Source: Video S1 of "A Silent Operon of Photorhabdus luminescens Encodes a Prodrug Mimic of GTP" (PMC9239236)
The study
The authors screen Photorhabdus and Xenorhabdus bacteria, which live with nematodes, for new antibiotics. They study one compound, ADG (3'-amino-3'-deoxyguanosine, a guanosine whose 3' hydroxyl is replaced by an amino group), and test how it affects Escherichia coli.

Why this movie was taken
It follows live cells during exposure to the compound, as part of the work on how ADG acts. E. coli MG1655 cells, from a culture regrown for 2 h, sit on a 1.5% agarose pad of growth medium containing ADG at 128 µg/mL (8 times the lowest concentration that stops visible growth), at 37°C. The pad also contains FM4-64 (membrane stain) and Sytox Green (enters cells with permeabilised membranes), but this movie shows only the greyscale phase-contrast channel. Single panel, 100× objective, one image every 15 min; no clock is printed, and the delay between drug contact and the first frame is not given. Sideways drift was corrected by software, so black borders may appear. No untreated control is shown. Scale bar 5 µm.

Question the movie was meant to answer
What happens to the shape, size, division and appearance of E. coli cells over time in the presence of ADG?

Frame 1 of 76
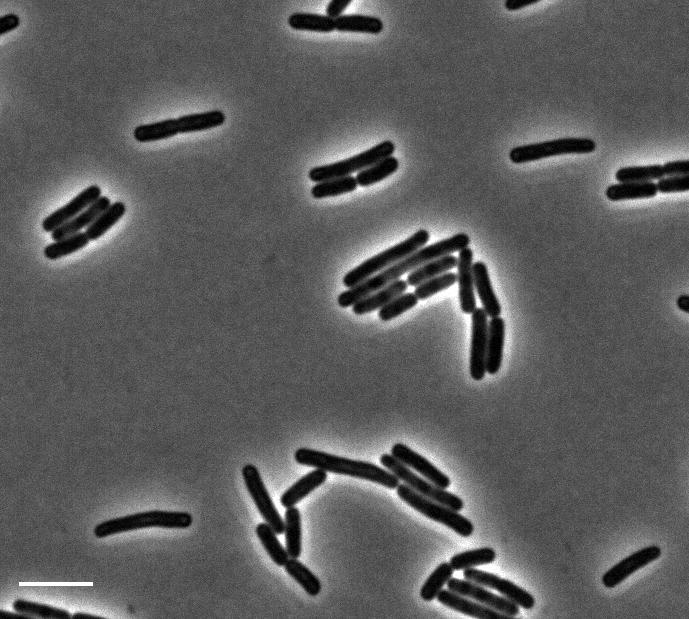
These are E. coli rods, each bounded by an inner membrane, a thin peptidoglycan wall and an outer membrane. Normally a rod inserts new wall along its sides, lengthens at nearly constant width while copying its chromosome, then the FtsZ ring directs mid-cell constriction into two daughters. In rich medium at 37°C this can take about 20 to 30 min, so the 15-min interval can miss individual steps. All of it depends on continuous RNA and protein synthesis. ADG lacks the 3' hydroxyl needed to extend an RNA chain, so if cells take it up and phosphorylate it, it could terminate transcripts. That is a hypothesis, and the movie can only test its consequences: whether growth and division stop, whether cells filament or swell, and whether they lyse.

For now the cells look intact and recently growing. They are smooth rods about 1 µm wide and mostly 3 to 7 µm long, and their uniform phase-dark interiors indicate dense, retained cytoplasm. Some are notched at mid-cell, and short end-to-end pairs and side-by-side groups probably are siblings from recent divisions. I see no bulging, no pale ghosts and no marked filamentation. Because drug contact preceded this frame by an unknown time, it is not a true untreated baseline, and some divisions may have occurred on the drug.

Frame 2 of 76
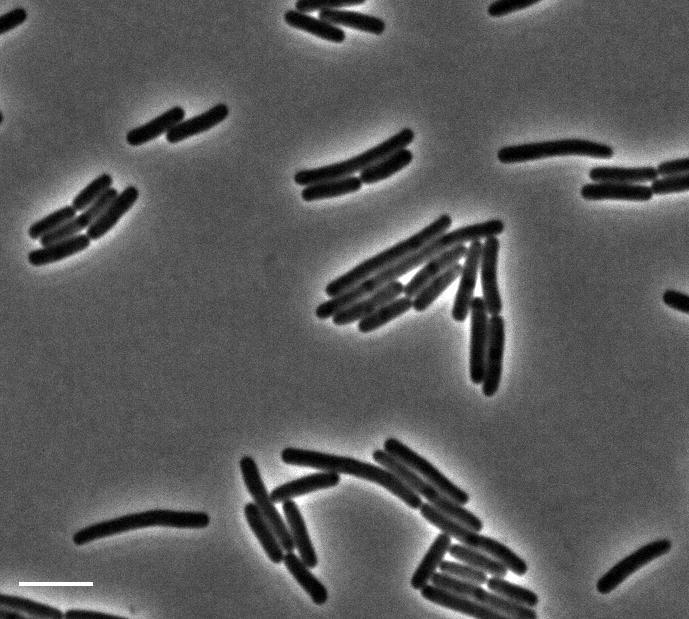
The cells are still growing and dividing on ADG. Well-isolated rods lengthened by roughly 25 to 45% at unchanged width (the lone rod near the scale bar went from about 6.7 to 9.4 µm). If exponential, that is a doubling time near 30 to 45 min, so side-wall synthesis is keeping pace with mass gain. Septation also finishes in several places: the notched isolated pair has separated and slid past one another, a rod in the small cluster below it is now two daughters, and another rod in the lower-right group has split at mid-cell.

Most E. coli mRNAs last only minutes, so this much growth argues against a near-complete transcription block so far. Uptake or phosphorylation of ADG may be slow, or inhibition partial.

Several rods have reached 8 to 9 µm or more without clear constriction. That could be early division delay, but some were already long at the start. Cells bend and slide where they push on neighbours. None bulges or loses its dense cytoplasm.

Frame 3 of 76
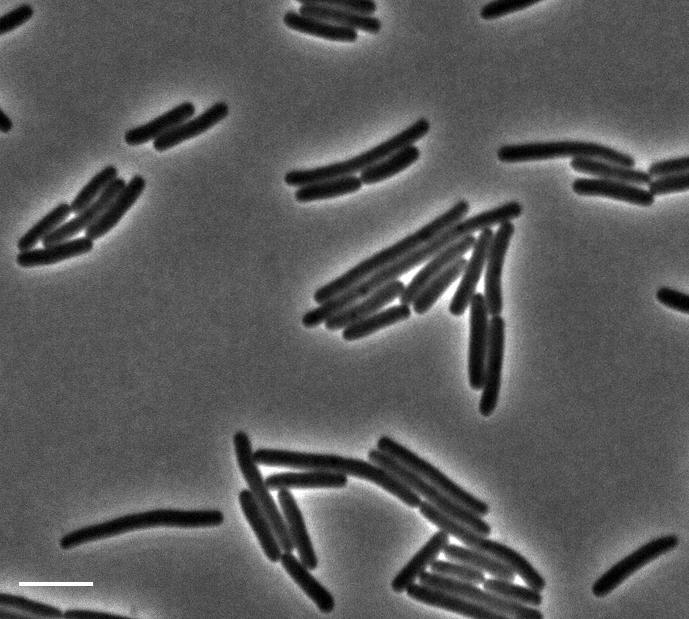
Growth continues but has slowed, and division seems to be stalling first. Isolated rods lengthened by only about 10 to 22%, against 25 to 45% in the previous interval: the longest gained about 20% (the lone rod near the scale bar went from about 9.4 to 11.2 µm), the two short rods beside the isolated filament only about 10%. If exponential, doubling now takes roughly 50 to 110 min. Width is unchanged, so the cells still insert side wall in an ordered way.

I see no clear new separation: the clusters keep the same members, and several rods of 9 to 12 µm show no deep constriction. This strengthens the earlier suggestion of delayed division. Slower growth alone would delay division, but rods this long would normally have constricted, so septation itself is probably impaired.

Gradual build-up of an active ADG nucleotide, progressively reducing RNA synthesis, would fit, but so would DNA damage or another stress, and there is no untreated control for pad conditions. The phase-dark cytoplasm and smooth outlines persist, so there is no visible lysis.

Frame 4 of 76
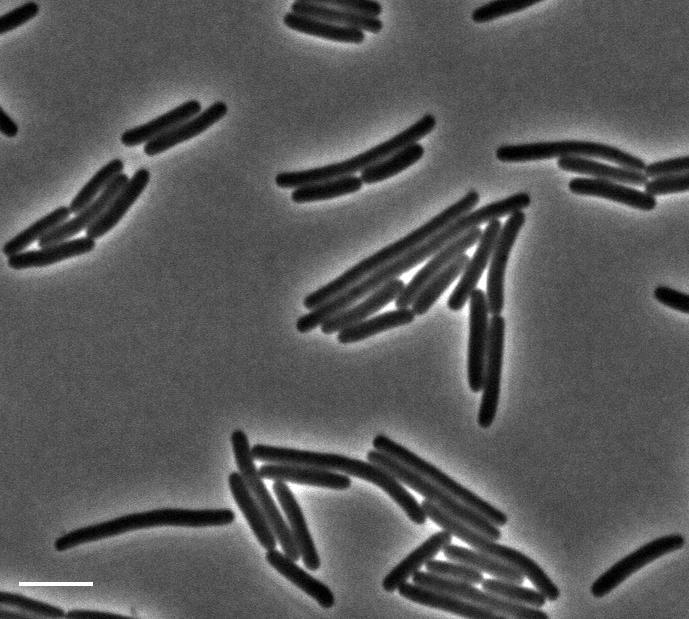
Elongation is slowing further, and I see no completed division. Most measurable rods lengthened by only about 5 to 14%. The lone rod near the scale bar went from about 11 to just over 12 µm, so its successive gains are roughly 2.5, 2 and 1.2 µm. If ADG had only stopped cells making new ribosomes and enzymes, the existing machinery could have kept adding about the same length each interval. The shrinking gains suggest that working synthetic capacity is itself falling. Short-lived mRNAs decaying faster than they are replaced would do this, though energy loss or pad conditions could too.

The clusters keep the same members, and neither the longest filaments (12 to 14 µm) nor the shorter rods show a clear new constriction. Division is therefore held back across cell lengths, while the slow side-wall growth keeps width constant. The absence of bulging or pale cells argues against a primary wall or envelope attack so far. Growth is slowing, but it has not stopped.

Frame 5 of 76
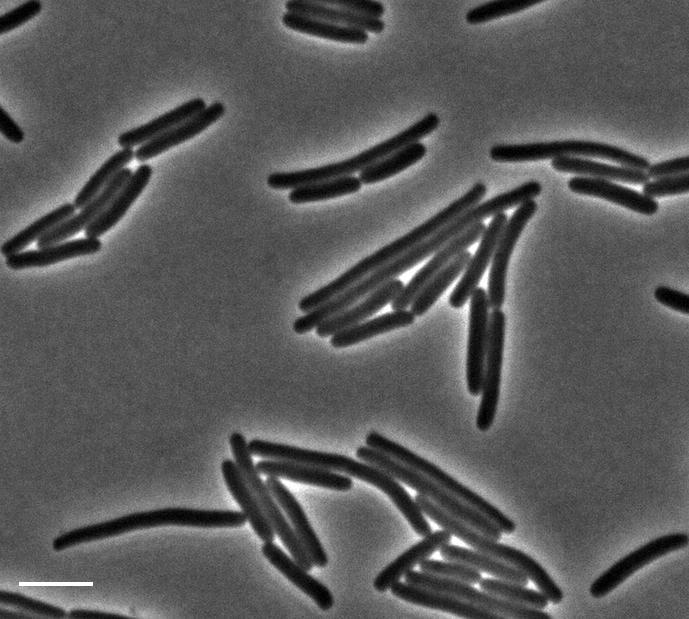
The cells are still making side wall, but only slowly, and they still are not dividing. Most measurable rods gained about 4 to 10% in length, and a few short ones barely changed. The lone rod near the scale bar went from just over 12 to about 13 µm and now touches the neighbouring cluster. A typical 7% gain would mean a doubling time of about 2.5 h, against 30 to 45 min early on.

The combination is informative. In E. coli where only septation is lost, filaments keep growing: cells deprived of FtsZ lengthen largely unaffected for several mass doublings [PMC5061873]. Here elongation has fallen too, which fits a loss of overall biosynthesis, perhaps through reduced RNA synthesis, better than a pure division block. DNA damage that also impairs growth, or pad conditions, remain possible.

Residual growth makes touching rods slide and splay. The cells keep their width and dense cytoplasm, with no visible lysis.

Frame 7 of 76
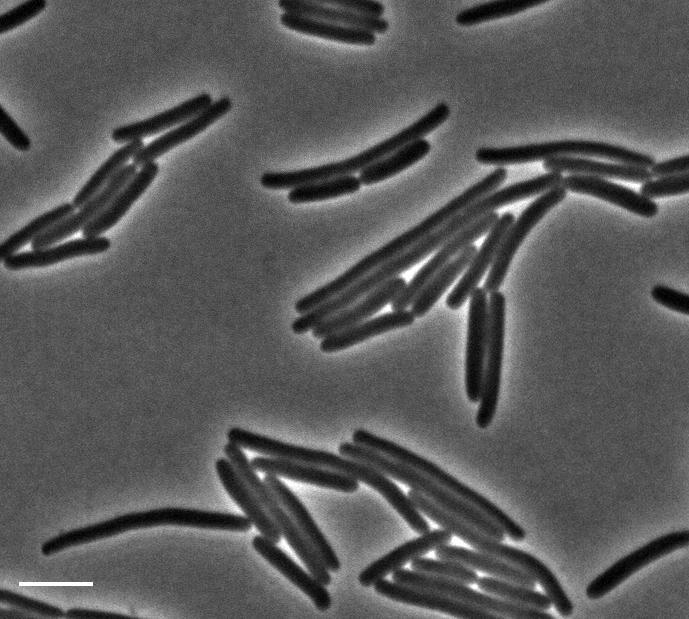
The cells are still making side wall 30 minutes later, but at a low rate, and they remain unable to divide. Most measurable rods gained about 5 to 14% over these two intervals; the lone rod near the scale bar went from just over 13 to about 14 µm. A typical 9 to 10% gain implies a doubling time of roughly 3.5 to 4 h. Growth is therefore not collapsing quickly: some synthesis persists, perhaps from long-lived enzymes and residual transcription.

Response varies between cells. One short rod in the isolated pair-and-filament group barely changed, while its neighbours lengthened by about 10%. Differences in drug uptake, activation or remaining machinery could explain this.

Growing cells still push hard enough to bend and displace others: the central group's outer rod bows further, and that group now reaches the adjacent one. Walls stay intact, without bulges. Paler rods inside groups owe their tone partly to phase halos, so they do not show lysis.

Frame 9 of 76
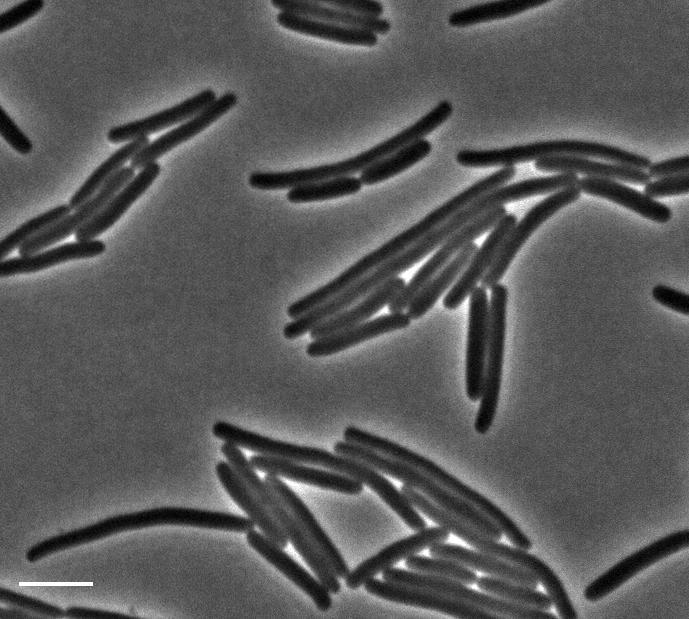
The longer cells are still making side wall at about the same low rate as before, so the sharp early decline has given way to a slow, sustained residual growth. Most long rods gained about 5 to 10% over 30 minutes; the lone rod near the scale bar went from about 14 to just over 15 µm. A complete block of RNA synthesis should have kept pushing growth toward zero, so partial inhibition with some continuing transcription seems likelier, though long-lived proteins could also contribute.

Cells differ more clearly now. Both short rods beside the isolated filament have almost stopped, while the filament gained about 7%. In the isolated-looking pair hanging below the central group, one rod gained about 10% and its neighbour almost nothing. Neighbours share nearly the same pad conditions, so this points to differences inside cells, perhaps in ADG activation or remaining machinery.

I see no new constriction, bulging or lysis. The lower groups now touch because their members keep extending.

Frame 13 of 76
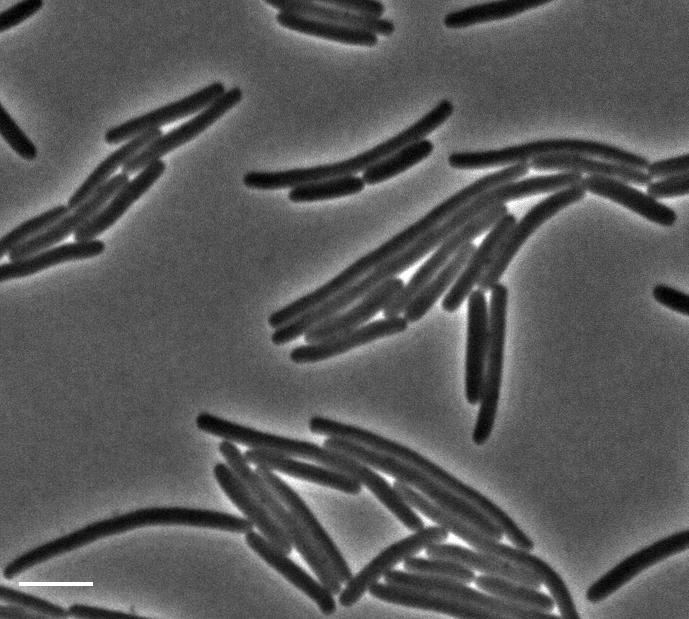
Three hours after the first frame, some cells are still inserting side wall, but the residual growth is uneven and, in several cells, fading. The lone rod near the scale bar went from just over 15 to about 17 µm, roughly 12% in an hour, with most of the gain early. If exponential, its doubling time would be about 6 h. The isolated filament gained only about 3%, against 7% in the previous half hour, so great length does not guarantee continued growth. Meanwhile the outer rods of the central and lower groups extended by about 10 to 15% and slid outward past their neighbours. "Sustained" in my last note therefore holds only for some cells.

Running down of pre-existing proteins under reduced RNA synthesis would explain the fading, with the faster cells perhaps keeping more transcription; nutrient or pad limits are not excluded.

No rod divides, and none shows a clear constriction. Constant width and retained dense cytoplasm indicate growth inhibition without visible lysis.

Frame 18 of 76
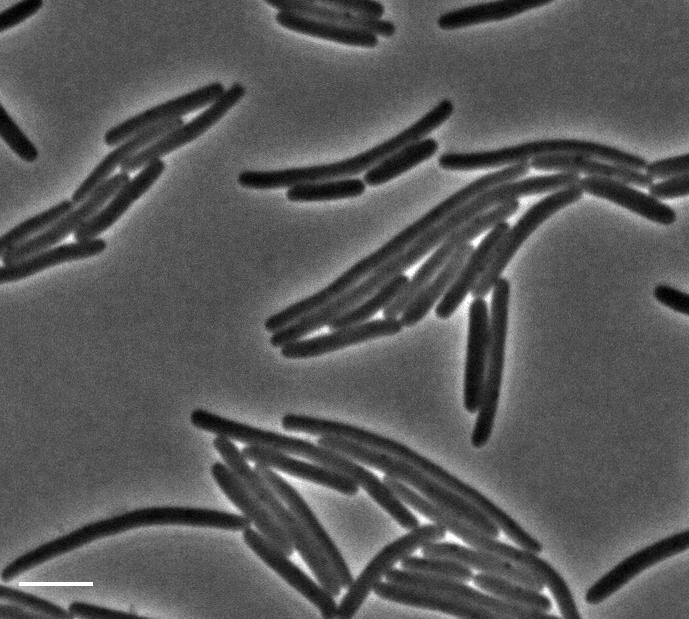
Growth is now close to arrest in most cells, and the few still inserting side wall are slowing too. Over these 75 minutes the lone rod near the scale bar gained only about 1%, against roughly 12% in the previous hour. The isolated filament and its two short companions gained about 2 to 4%. The outer rod of the lower group is the clearest exception: it lengthened by about 12%, from roughly 17 to 19 µm, but mostly in the first 45 minutes. Cells thus reach arrest at different times, as expected if they differ in remaining biosynthetic machinery or residual transcription. Pad exhaustion could also contribute.

Not every displaced rod is growing: the left member of the hanging pair moved outward without measurable lengthening, pushed or released by neighbours.

Still no rod divides or clearly constricts, so slowed elongation has not let septation catch up. Smooth walls and dense cytoplasm point to growth arrest without visible lysis, though phase contrast cannot show whether these cells remain viable. A few crowded rods contain faint dark specks, too indistinct to identify.

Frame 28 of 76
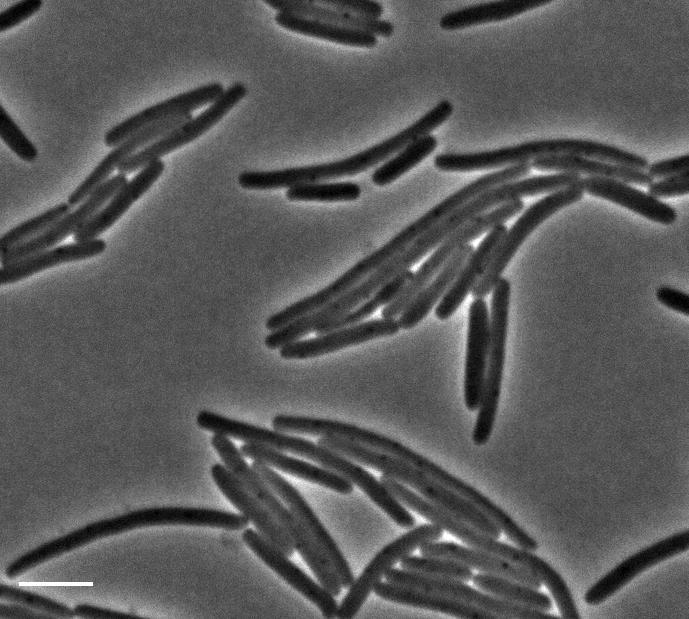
Net elongation has now stopped in nearly all cells, and several have become slightly shorter over these 2.5 hours. The two short rods beside the isolated filament each lost about 6 to 7% of their length, the left member of the hanging pair about 3 to 5%, and the lone rod near the scale bar about 2%. Even the late-growing outer rod of the lower group gained only about 2%. Such small shortening at intact outlines probably reflects loss of water or turgor as metabolism runs down, or cytoplasmic mass breakdown without replacement; pad drying could do the same.

Small phase-dark specks, previously indistinct, now stand out at fixed places in many rods, in crowded groups especially. These are compact, dense material, perhaps protein aggregates, RNA-protein condensates or polyphosphate granules. Mature protein aggregates in starving E. coli have been described as phase-bright [PMC8406143], so dark specks are not their usual appearance, though optics differ between microscopes. Any of these would fit stressed, non-growing cells, but none identifies ADG's target.

No rod divides, bulges or turns into a pale ghost, so the cells are arrested without visible lysis.

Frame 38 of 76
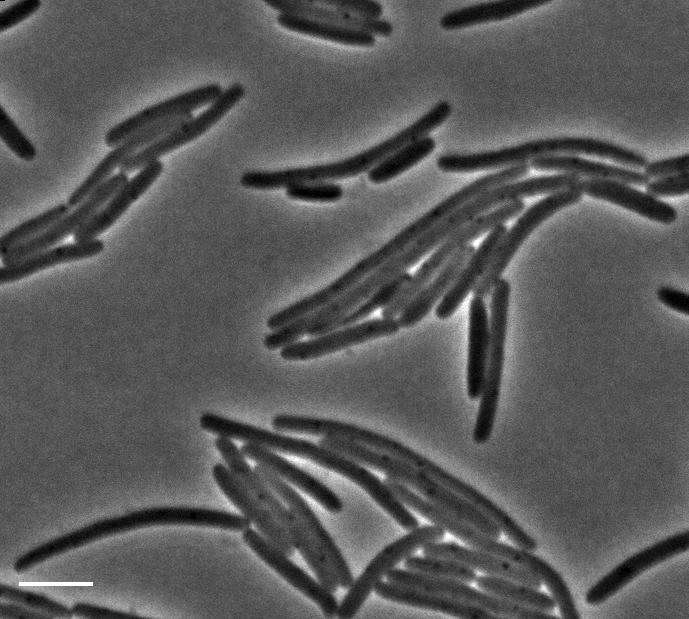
Growth remains arrested, but at least one cell has now suddenly lost water. The short rod under the isolated filament held its length for most of these 2.5 hours, then shortened by nearly 20% within a single 15-min interval, ended about a quarter shorter, and became darker as its cytoplasm was concentrated. Wall breakdown or slow starvation should not act so fast; an envelope leak that lets ions and water escape fits better. Removing turgor by osmotic shock shows E. coli walls to be stretched by only about 10% [PMC8418109], so wall recoil alone probably cannot explain a 25% loss; the cytoplasm has probably also drawn back inside its wall. Sytox Green would test for a leak, but it is not shown.

The left member of the hanging pair made a smaller change of the same kind: it shortened by about 5% and darkened within about half an hour, then held steady. The lone rod near the scale bar lost only about 3 to 4%, consistent with slow energy decline or pad drying. One rod in the lower group swung away from its neighbour without lengthening, probably as contacts relaxed.

Specks remain fixed in place, and I see no division, bulging or pale ghosts. If this rod is dying, it does so hours after growth stopped, as a late consequence of arrest rather than the primary action of ADG.

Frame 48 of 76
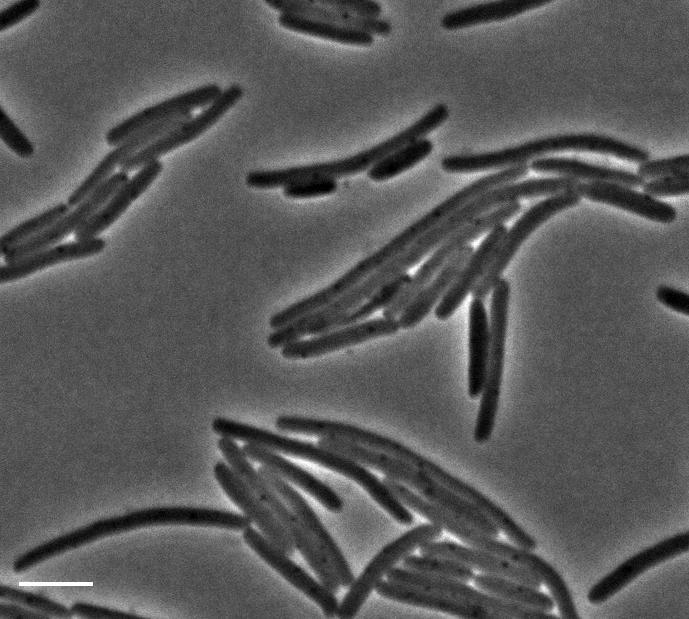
The cells remain arrested, now almost 12 hours after the first frame, and slow shrinkage is spreading to some rods that had held their length. The isolated filament is about 4 to 5% shorter, and the longer of the two short rods beside it lost about 6%. The upper-left rod of the lower group lost about 8%, mostly in the second half of this interval, its ends drawing back along its neighbours. The lone rod near the scale bar barely changed. Such uneven, gradual loss looks more like cells losing turgor as energy or cytoplasmic mass runs down than uniform pad drying, though drying may contribute.

The short rod under the filament has shortened little further, so most of its loss happened in that one event. It is still phase-dark, but its outline is now less even and faint particles lie nearby, perhaps leaked material or membrane fragments, perhaps just debris.

In the group right of centre, the long filament arched away from the rod beneath it, opening a gap; stored bending stress between touching cells probably drives this rather than growth.

The dense specks persist. I see no regrowth, division, bulging or pale ghosts, so the cells show no visible escape from arrest.

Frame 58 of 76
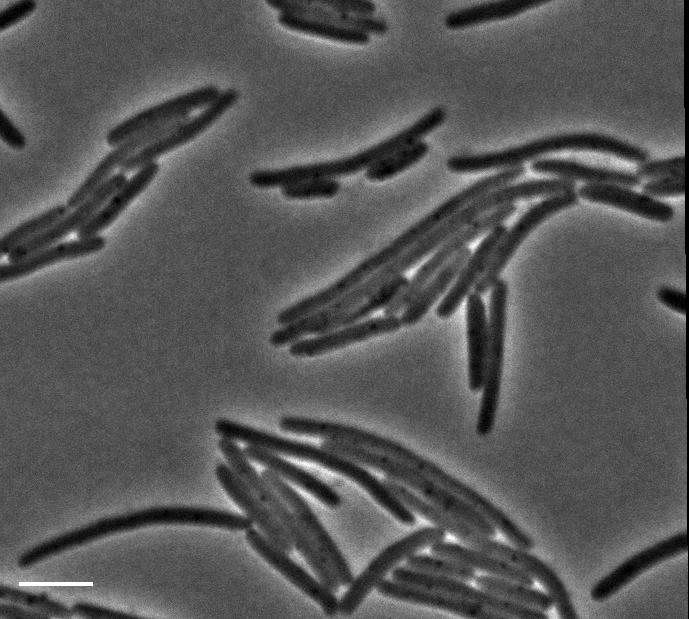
A second cell has now shrunk suddenly, and the darkest, shrunken cells have then become less dense. The left member of the hanging pair shortened by about 10 to 13% within the first half hour and stayed short and very dark for about 1.5 hours. Over the last half hour it paled and re-lengthened to within about 5% of its starting length. The short rod under the filament paled and lengthened slightly in the final 15 minutes. Its companion shrank by about 10% over two hours, darkened, then paled one interval earlier than the other two, exposing dense specks.

Water re-entering and diluting concentrated cytoplasm, which swells back toward its old wall, would explain these changes; failing membranes could allow this, with some contents escaping. The lone rod and most neighbours stayed equally dark and the three cells were not exactly synchronous, so neither a focus shift nor a pad-wide change explains the paling. Recovery of length in the hanging cell also suggests that its wall had not been lost when it shrank.

Elsewhere cells remain arrested and dark, without division, bulging or empty ghosts.

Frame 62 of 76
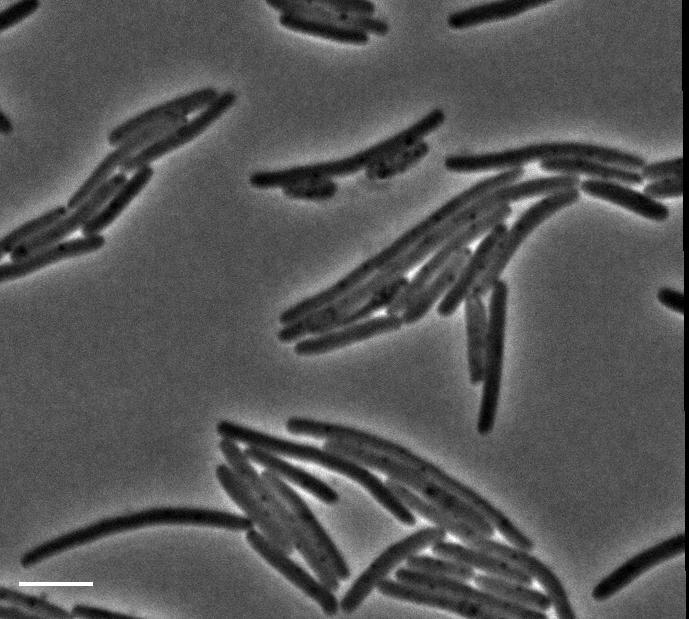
A few arrested cells are now losing their cytoplasm, the clearest visible sign of death so far. The left member of the hanging pair stayed dark for most of this hour, then turned pale within one 15-min interval, keeping its rod shape and ending slightly shorter. Dilution by re-entering water, which I proposed for the earlier paling, should not shorten the cell, so here its soluble contents have probably leaked out through a failed envelope while the wall stayed largely whole. The longer of the two short rods beside the filament is paler, speckled and ragged, probably on the same path; the shorter one is only grainier and slightly wider. In the hanging cell, shrinkage came about three hours before loss of density.

One rod in the upper-left group shows the shrinking stage directly. Within a single interval its ends drew in by about 8%, and its dark contents parted into two pieces with a nearly clear gap between them, as when cytoplasm pulls away inside its wall. The gap then closed, leaving the rod continuous, very dark and about 13% shorter. The long filament right of centre, which had been arched, settled onto the rod beneath within one interval, probably as bending stress relaxed. Most cells stay dark and arrested. Sytox entry would test leakage; ADG's direct role remains unproven.

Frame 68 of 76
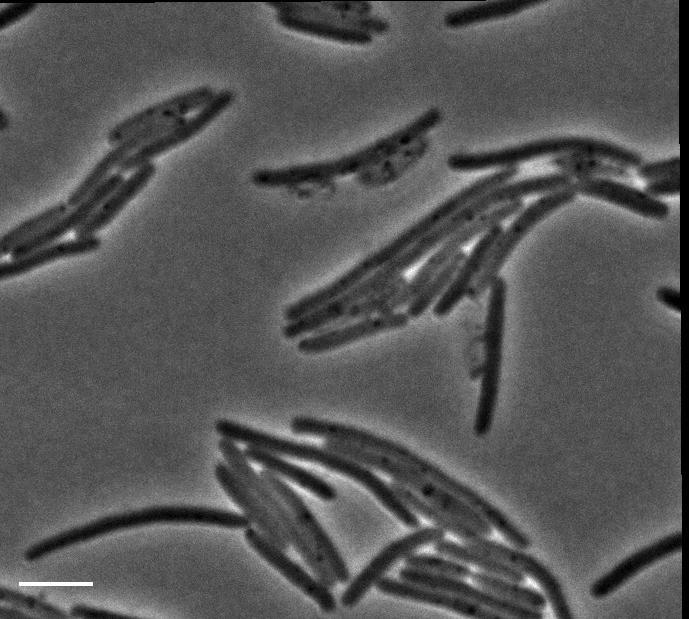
A few arrested cells are now disintegrating, so death has progressed from leakage to loss of the cell body. The hanging cell kept fading over these 90 minutes, its outline breaking up until only specks and fragments remained. The shorter rod under the filament lost its rod shape first, rounding into a dark ball over about half an hour, then burst within one 15-min interval, leaving scraps. Its companion put out a pale, rounded protrusion at its inner end and became broad and mottled. The wall I called largely whole is therefore failing too, probably because peptidoglycan hydrolases keep cutting it in cells that can no longer repair it; cytoplasm still bounded by membrane then bulges through.

Not every shrunken cell follows this path. The dark rod in the upper-left group paled and re-lengthened to nearly its starting length with a smooth outline.

In the group to the right of the centre, a rod beneath the long filament paled from about mid-interval, then drew together into a wide, speckled body, and the filament bowed further. The specks outlast the cytoplasm, so they are insoluble material, such as aggregates or granules.

Most cells, including the lone rod, stay dark and rod-shaped. Lysis this late and patchy looks like a consequence of prolonged arrest, not ADG's primary action.

